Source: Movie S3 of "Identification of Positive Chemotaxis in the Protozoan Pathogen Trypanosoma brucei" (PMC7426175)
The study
The authors grow procyclic (tsetse midgut stage) T. brucei on semisolid agarose, where the parasites move collectively ("social motility", SoMo), and use time-lapse imaging to ask how groups move with or without a neighbouring colony of E. coli.

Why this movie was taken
It is an additional recording of T. brucei alone, with no E. coli deliberately added. Procyclic T. brucei brucei 29-13 cells were spotted (5 µl at 2 × 10^7 cells/ml) on 0.4% agarose in SM medium in a 100 mm dish. There is no fluorescent marker: this is a single whole-plate view by ordinary photography over a light box. The plate is upside down and seen from its bottom side, so left-right curvature is mirrored relative to a view from above. The paper calls a group of parasites extending from the inoculation site a "projection". One frame every 30 min, starting 24 h after plating; the caption says 161.5 h, but 276 frames fit an end at about 161.5 h after plating. No scale bar or printed clock.

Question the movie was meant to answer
Without added bacteria, how do the parasite groups spread over the plate, and do their shape, spacing, direction or speed change with time?

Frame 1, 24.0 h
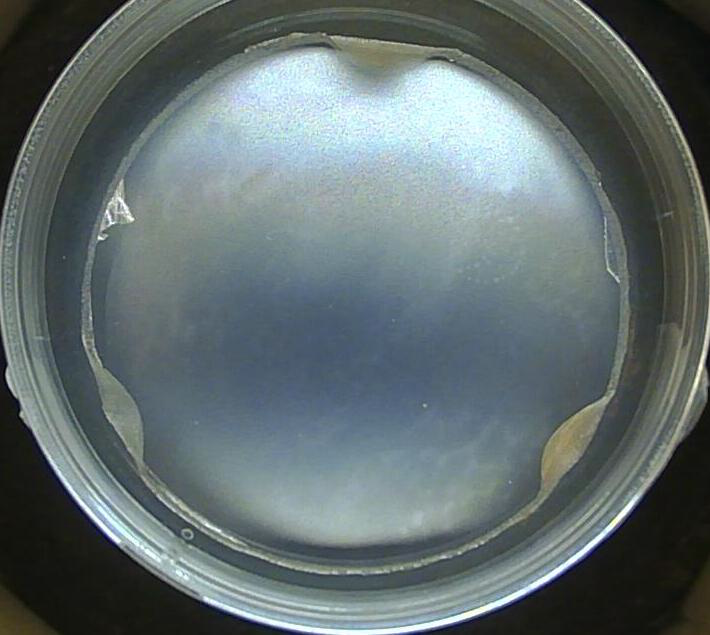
The system is a population of procyclic *Trypanosoma brucei*, the tsetse midgut form, living on the wet surface of soft agarose. Each cell swims with a single flagellum attached along its body, whose beat pulls it forward tip first. The inoculum was about 10^5 cells; on such plates cells at first divide roughly once a day [PMC8807625], so it has probably only about doubled. In other work, such cells multiply at the inoculation site, gather into dense groups at its edge, and then advance as projections, swimming tightly packed within a thin fluid layer [PMC7987620]. Those projections usually stay apart, and cAMP signalling at the flagellum and self-made pH gradients have been implicated in guiding them [PMC8807625]. With no bacteria deliberately added, this plate asks what pattern, heading and speed the parasites produce by themselves.

At 24 h the parasites have not formed any recognisable projection. A faint, incomplete arc of pale specks well to one side of the plate centre is probably the edge of the inoculated patch, with cells already in small clusters. Haze and uneven backlighting hide the rest of it, so the population's extent cannot be judged yet; it is probably still in its growth and assembly phase.

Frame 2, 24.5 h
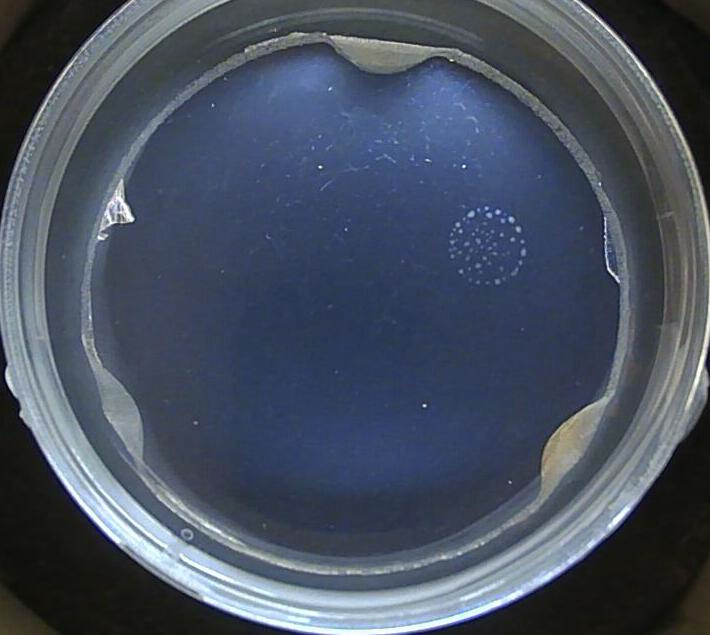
The parasites are already gathered into dozens of separate clusters within one round patch, about a tenth of the dish across and well to one side of the plate centre; this is almost certainly the footprint of the inoculated drop. They did not assemble in half an hour: the haze has cleared, and the specks faintly visible at 24.0 h sit at the same place.

Larger clusters line the rim, with mostly smaller ones scattered inside. Known edge accumulation in social motility fits this, but the drying drop may also have carried cells outward. Swimming cells probably meet and stay together in small pools of surface fluid, while division enlarges each group; single cells are not resolved here. No cluster extends beyond the rim, so projections have not begun.

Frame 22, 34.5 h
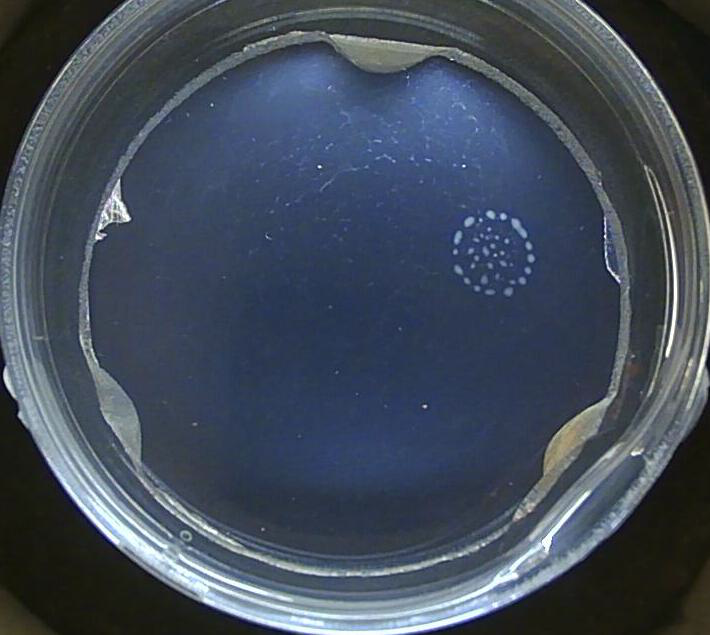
The parasites are consolidating at the colony edge: the rim clusters enlarge and neighbours merge, so many small dots become a ring of fewer, larger, often elongated groups. The change is gradual, and the longest merged group lies on the side facing the nearest dish wall. Interior clusters stay mostly small. Division probably adds cells everywhere, but rim cells may have better access to nutrients or recruit swimmers from nearby. Merging could come from cells swimming between groups, or simply from their shared surface fluid coalescing. Continued rim growth makes deposition by the drying drop an incomplete explanation.

The ring widens by only about a tenth, and its groups lie along the edge rather than extending radially, so no clear projection has formed. The whole patch, interior included, also shifts by about 1 mm, while marks elsewhere on the plate stay put. That is more likely slippage of the surface fluid or gel than directed migration, because all the clusters move together.

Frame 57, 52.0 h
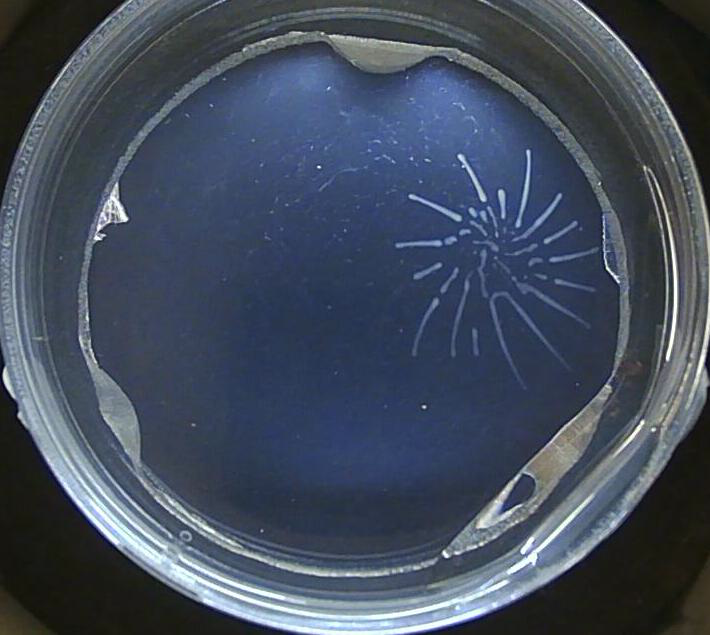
The parasites have switched from gathering at the rim to collective migration. Rim clusters begin stretching radially by about 40 h, then become long projections on every side. The longest tips are still speeding up, from about 0.6–0.7 mm/h at 44–48 h to about 1 mm/h at 48–52 h, estimated from the 100 mm dish. Division alone cannot explain this: some groups have left the rim completely, with their rear as well as their front moving outward. Inner clusters also stretch into radial streaks, so the interior is probably feeding cells outward.

Neighbouring tips fan apart without fusing, although two streams share a base. This fits mutual avoidance, perhaps through self-made pH gradients or other secreted cues, but radial geometry alone would also separate them. Several projections bend the same way, to their left in this view and so to their right from above; flagellum-driven swimming near a surface may impose that bias. Some projections are thick and others thin and faint; the uneven backlighting exaggerates this, so differences in cell number are not secure. Nearness to the wall has not stopped advance.

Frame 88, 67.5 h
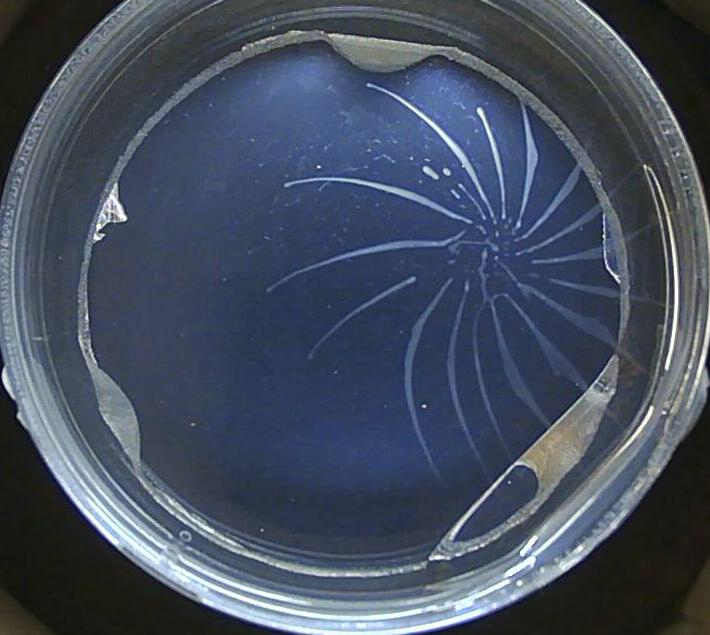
The parasites sustain collective migration, with most open-field tips moving at roughly 1.0–1.3 mm/h and still gaining speed slightly, while the streams behind them broaden. Almost every projection now arcs to its left in this view (right from above), on all sides of the colony. A shared local gradient cannot easily explain that, so it strengthens the case for a bias in flagellum-driven swimming, though tips steering off neighbours could still contribute.

Neighbours stay apart side by side, but avoidance is not absolute: a later stream catches the rear of a detached group by about 65 h and joins it, and gaps in other streams also close. Followers may use the trail's fluid film. A few short groups lag between two long projections, perhaps inhibited by them or short of cells.

Wall-facing streams are not blocked at the ragged ring seen in this view, which belongs to the imaging setup rather than the gel. They pass it from about 58 h, and the first run on close to the dish wall by about 65 h. Behind their fronts they swell into blades. Cells may accumulate once a tip meets the wall, but a stream with a free tip also widens, so division and continued supply probably contribute.

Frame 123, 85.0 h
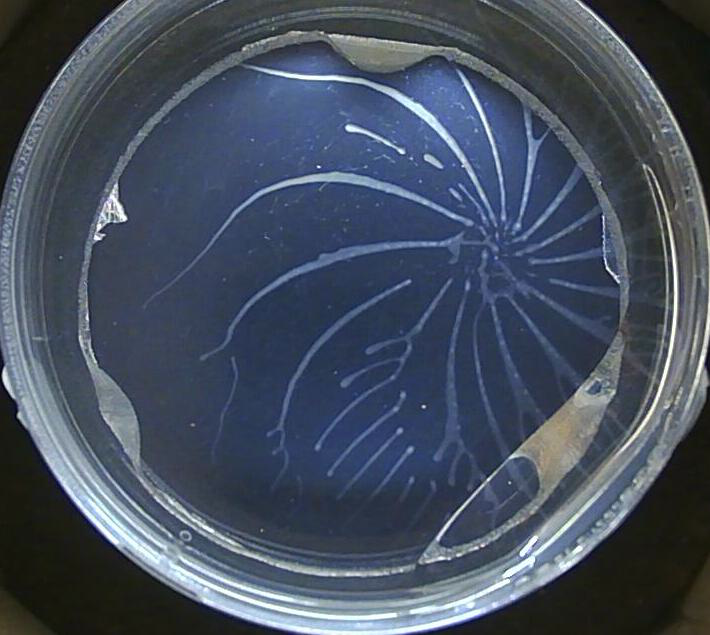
The parasites add a second mode of spread: a long projection breaks up into new ones. The freely advancing stream that had been widening begins to undulate by about 71.5 h. By 73.5 h it sends out side branches, first along its broad middle and then toward its tip. By 82 h several have separated, roughly 3–4 mm apart, and the connecting stretches of parent have emptied, so cells have moved sideways rather than only multiplied.

All these branches leave from the outer side of the bend, facing the wider gap. Crowding probably triggers departure, and cues from the closer neighbour may block the inner side; an instability of the fluid film could also set the spacing. The next stream forks by about 82–85 h. Near the closest dish wall, fine new streams also appear between the older ones from about 72–82 h.

Longer branches advance at about 1.2 mm/h, while the free tips of the longest streams reach about 1.4 mm/h before the late 70s; branches nearest the colony lag. Most open-field tips still arc left in this view, but one thin tip detaches as its parent sends a branch outward, and the uppermost front straightens, so the turning bias can be overridden.

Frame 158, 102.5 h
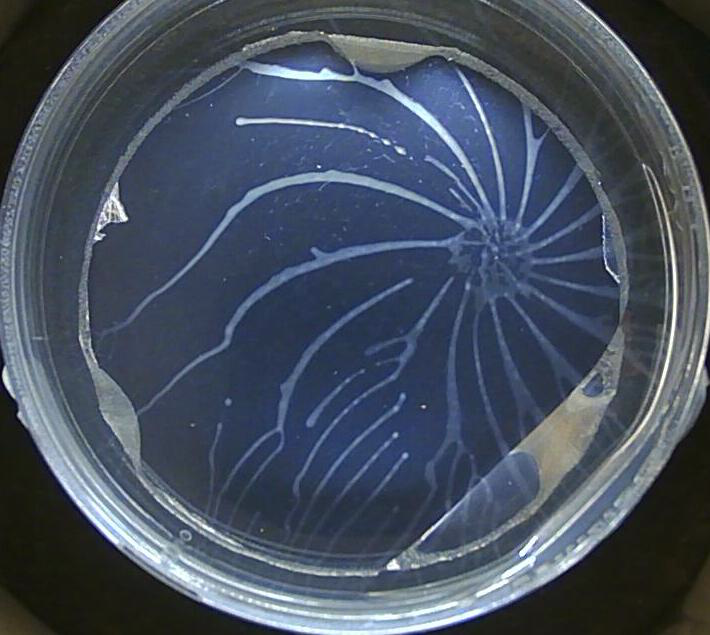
The parasites are now filling the gaps left by the first projections. The long open-field fronts pass the ring of the imaging setup at about 88–92 h and, in several places, reach the outer plate near the dish wall by about 98–102 h. The previously lagging group between the two upper streams lengthens by about 15 mm, averaging roughly 0.9 mm/h, so any inhibition by its neighbours was not permanent. Its front runs nearly straight between them, consistent with mutual repulsion overriding the left-turning bias. Its tail breaks into beads, perhaps because cells leave or the fluid film breaks up.

The thin tip that had detached earlier moves on as a whole, its rear drawing forward, and from about 99 h it sheds its swollen rear end as a compact round spot left on its own trail. The spot therefore consists of stranded parasites.

The side branches become parallel streams. Short inner branches stall or move slowly, perhaps hemmed in or on used medium. The uppermost stream sends a branch toward the wall and a thin left-turning one from its far end, while its neighbours mostly widen or hold a stalled bud; crowding may therefore need free space nearby to trigger breakup.

At the inoculation site, the sparse interior becomes a denser network, suggesting that remaining cells still multiply there, although inward movement cannot be excluded.

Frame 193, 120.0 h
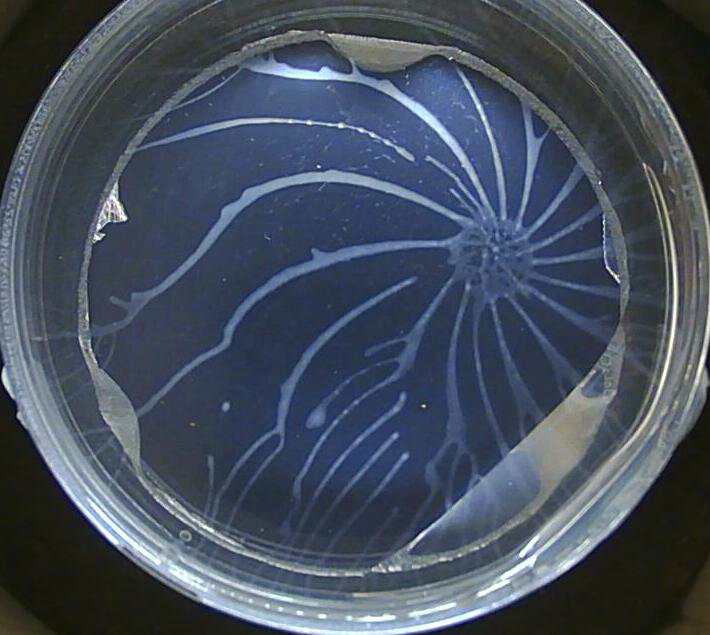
The parasites are both thickening existing routes and opening new ones. The detached group between the two upper open-field streams moves at about 0.95 mm/h, slightly faster than before, and reaches the ring of the imaging setup by about 119 h, so long separation from the colony has not slowed it. Its path bends left again, consistent with the turning bias, though it also stays within the gap between its neighbours. Its beaded tail becomes more continuous, so loss of cells from the tail looks less likely; division or backward-moving cells probably refill the gaps.

In the next stream, a swelling moves outward along the stream and, by about 116 h, breaks out on the side facing the open gap. By 120 h it has become a short side branch a few millimetres long, with a second bud beside it. This again suggests crowding where space is available. By contrast, a hemmed-in inner branch barely advances while its front swells into a blob, so cells can accumulate without migrating; its rear has meanwhile rejoined its parent stream. The compact spot shed earlier stays where it was and slowly brightens, as stranded but dividing parasites would. Broad lanes remain empty, which supports continued mutual avoidance.

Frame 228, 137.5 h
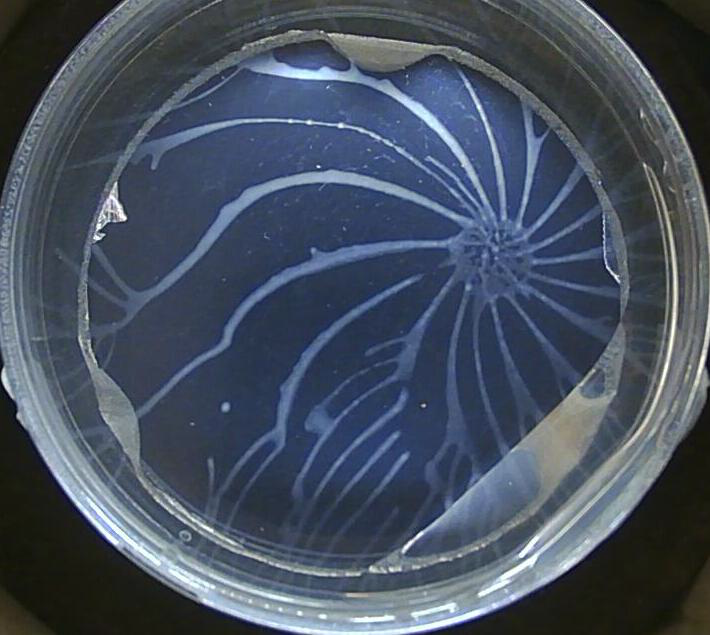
The parasites keep opening new ground. The first terminal branch of the second upper open-field stream advances at roughly 0.7 mm/h and passes the ring of the imaging setup at about 126 h; its tip is still moving beyond it, at about 0.4 mm/h by the end. The second branch follows beside it at about 0.5 mm/h, perhaps with fewer cells or slowed by its neighbour.

Both turn right in this view, against the usual bias, into the wide gap. By about 131 h the detached group across that gap raises a short bud on its left side, also facing the gap. Open space therefore seems to set which side branches, probably through lower levels of secreted cues.

That group's front also runs on past the ring, at about 0.5 mm/h or less, while its tail nearly links with short groups near the colony. Division, outward followers or backward-moving cells could fill this.

The hemmed-in inner front does not advance but spreads sideways, touches the neighbouring branch at about 124 h and fuses with it. Avoidance can thus give way when two dense groups are only about a millimetre apart. Most other streams hold their routes, still unfused.

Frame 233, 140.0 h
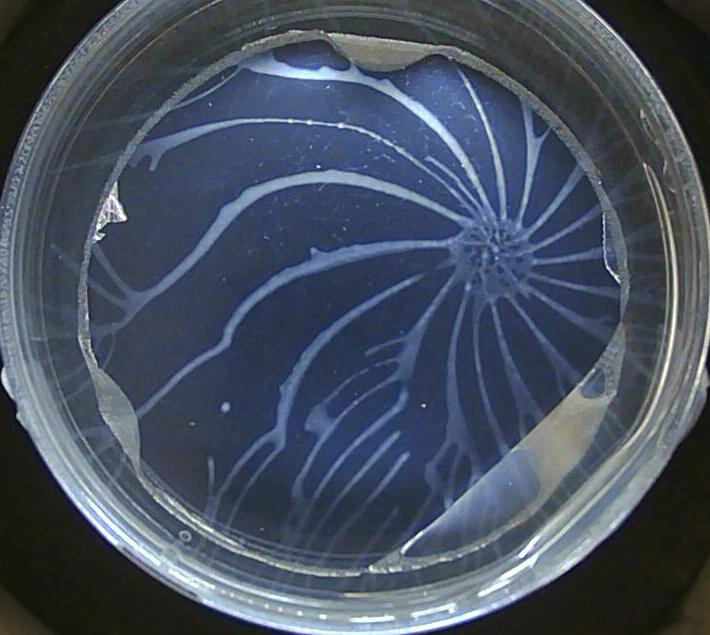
The parasite groups mostly hold their outlines over these 2.5 h, but the youngest fronts are still moving. Beyond the ring of the imaging setup, the tip of the first terminal branch and the front of the upper detached group each gain about 1 mm, roughly 0.4 mm/h. That is about a third of the earlier free pace, and both are now nearing the dish wall. Most other fronts passed the ring long ago, so still stream edges inside it do not by themselves show that migration was arrested.

The side buds are a genuine standstill. The left-side bud on the detached group barely lengthens despite the wide gap ahead, and the older bud on the stream below the two upper ones stays stalled. Open space may favour which side a bud forms on, but it is not enough to drive advance; the buds probably also need more cells, more fluid or a steeper gradient of cues.

Static outlines do not mean idle cells: parasites could still swim within the streams, and at about one division a day, growth would add only some 7%, too little to widen them visibly.

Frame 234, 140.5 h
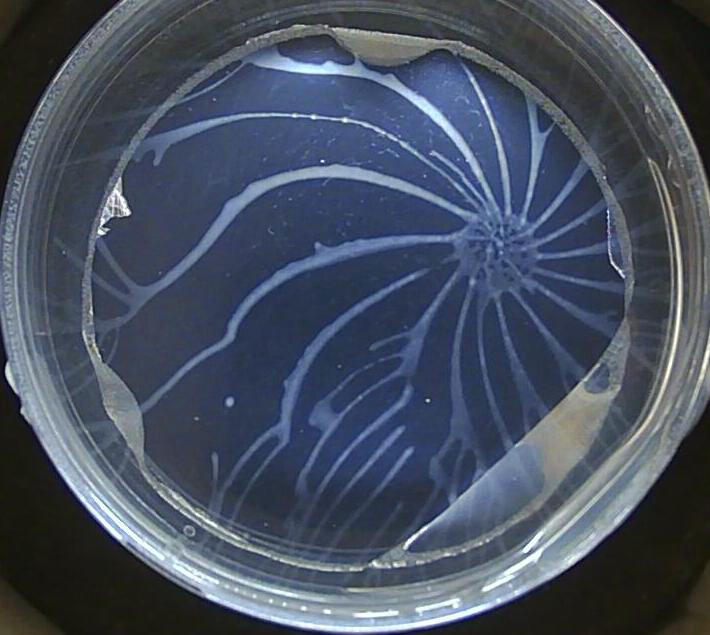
The parasite groups show no measurable migration in this half hour. The colony, streams, surrounding ring and marks on the plate all shift together by just under 1 mm, so the camera or the whole setup moved rather than the cells. Once that shift is allowed for, the streams and the stalled side buds keep their shapes and spacing. Even a front at the recent pace of about 0.4 mm/h would cover only about 0.2 mm in this time, so one interval cannot rule out slow advance, or confirm the creep of the youngest fronts toward the dish wall.

Cells may still be swimming and dividing within these fixed outlines; at about one division a day, growth would be only one or two percent. The compact round spot in the empty lane neither spreads nor sends out projections. It was shed from the rear of the thin detached group, so a small cluster of parasites can survive without migrating, perhaps because it is too few to build a gradient or lacks a fluid trail.

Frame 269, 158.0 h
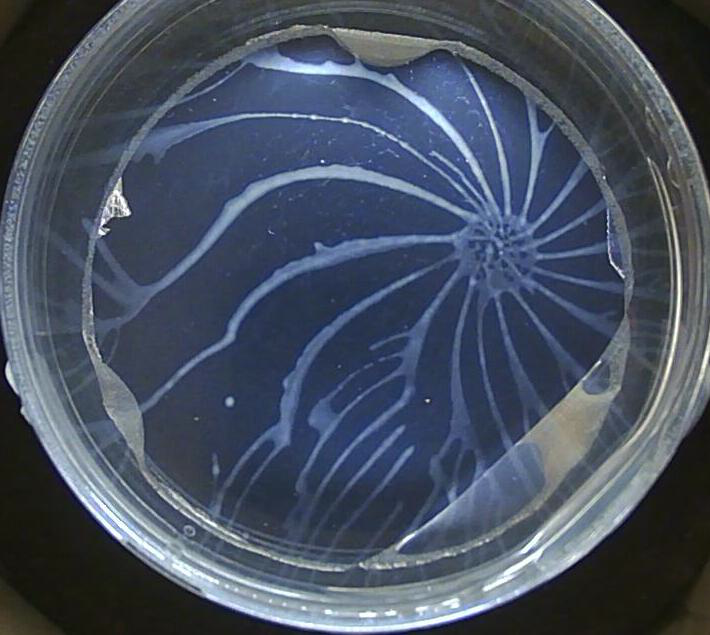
The parasites are finishing their last advances and then consolidating. The second terminal branch emerges beyond the ring of the imaging setup by about 144 h and stops by about 151 h, a few millimetres short of the dish wall; the first reaches the outer plate close to the wall at about 146 h. No group crosses a wide empty lane in 17.5 h. The detached upper group widens near the ring, and its left-side bud shortens into that broad front instead of becoming a branch. Its streak beyond the ring also broadens and strengthens, so cells probably still move outward along that route.

The stream that forked after the first one reconnects with the colony by about 148 h, as a spur from the colony and the stream's own rear grow toward each other. Followers, backward swimming or division could each contribute. That stream and the one above it also widen by roughly a fifth and gain small bumps, but none advances. The rear of the thin detached group rounds up into another bead.

At about one division a day, numbers should rise by some 65%, yet the upper two streams widen hardly at all. Growth may have slowed on depleted or acidified medium, or cells may be stacking deeper. Apart from the one swollen inner front, neighbouring lanes remain unfused, so their separation outlasts active advance.

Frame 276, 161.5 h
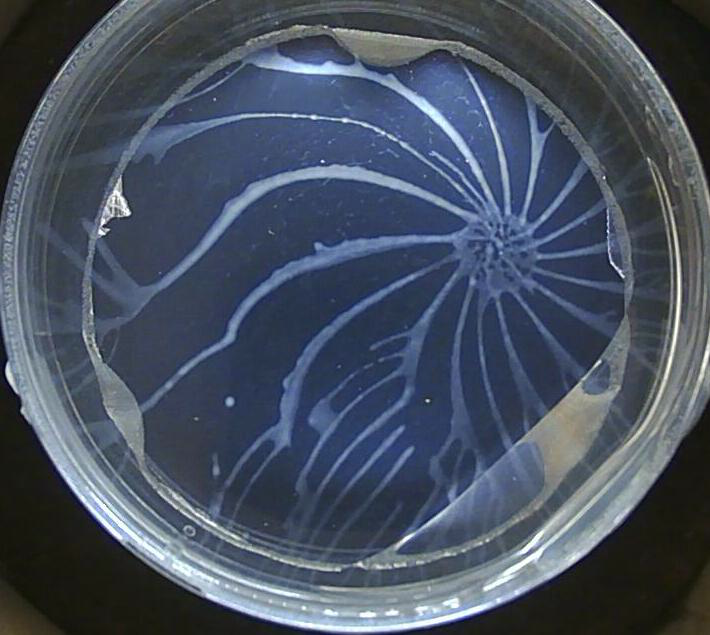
The parasite groups end the recording in a standing pattern. In 3.5 h a free front at the earlier pace would cover nearly 4 mm, yet the side buds, the swollen inner branch, which remains fused to its neighbour, and the terminal branches stay in place, and no new projection leaves any stream. The faint streaks beyond the ring of the imaging setup show no clear gain either.

For most streams the likely reason is simple: their fronts have already run to the neighbourhood of the dish wall. That does not explain the buds and the last terminal branch, which stopped with empty agarose ahead. In other work, local acidification by the parasites can both space projections and halt them [PMC8807625]. Depleted medium or drying of the surface fluid remain possible, and this movie cannot separate these causes. Stationary edges do not show that cells have stopped swimming. At about one division a day numbers would rise only about 10%, which would be hard to see in these narrow streams, especially if cells stack deeper. Neighbouring lanes remain largely separate, preserving the curved routes laid down during active migration.

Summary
Procyclic *T. brucei* swim by flagellar beating and multiply on wet agarose. In this movie, local gathering becomes collective migration, then largely stationary streams. By 24.5 h the parasites form clusters within the inoculated patch, and rim groups enlarge and merge through 34.5 h. From about 40 h they stretch radially, and by 52 h projections leave on all sides. Some detach completely, so whole groups migrate and colony growth alone cannot explain the spread.

Tips speed up from about 0.6–0.7 mm/h (44–48 h) to about 1.4 mm/h (mid-70s) and mostly arc in one shared direction. From about 71.5 h one stream undulates, branches sideways and breaks into parallel groups. The ragged ring in the view belongs to the imaging setup, and streams pass it freely. The nearest fronts come close to the dish wall by about 65 h and many open-field ones at about 98–112 h; a lagging group and terminal branches are still advancing there at 140 h.

By about 151 h visible advance has almost ceased, mostly with fronts near the wall, while gaps behind some groups refill. Division, cell recruitment, mutual avoidance and surface fluid probably act together, but single cells and chemical cues are not visible.

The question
The movie answers this partly: the pattern is clear, the mechanism is not. Without added bacteria, parasites spread as separate radial projections (52 h) that become long, curved streams (102.5 h). Most tips curve left in this view, right from above, though later branches turn right into a gap. Side-by-side spacing persists, with one local exception: a stalled, swollen inner front fuses with its neighbour at about 124 h.

Speed changes with time: early fronts accelerate to about 1.4 mm/h, a late group moves at 0.6–0.95, and terminal branches start at 0.5–0.7 and slow to about 0.4. The authors' other parasite-only plate shows the same one-way curvature but no comparable row of side branches, so the curve looks general and the breakup may not be.

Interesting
1. One stream produces side branches about 3–4 mm apart, all on the outer side of its bend (73.5–85 h). A crowding threshold plus inhibition from the nearer neighbour could explain this, as could a fluid-film instability. I am confident of the pattern, not the cause. Varying neighbour distance and surface wetness, with pH imaging and cAMP-signalling mutants, would separate these.

2. Streams avoid each other sideways, yet rear gaps close: a stream that had forked earlier rejoins the colony at about 148 h, its gap filling from both ends, and a detached branch rejoins its parent by 120 h. Old trails may guide followers, or cells may swim backward. I am confident of the reconnection. Differently labelled cells would show the direction.

3. A thin detached group sheds its swollen rear at about 99 h as a compact spot that stays put for the remaining 60 h, brightening without migrating. Its origin is clear, so it is most likely stranded parasites rather than a contaminating colony. It may be too small to build its own gradient, or may lack a fluid trail. Spotting clusters of graded size with pH imaging would test this.

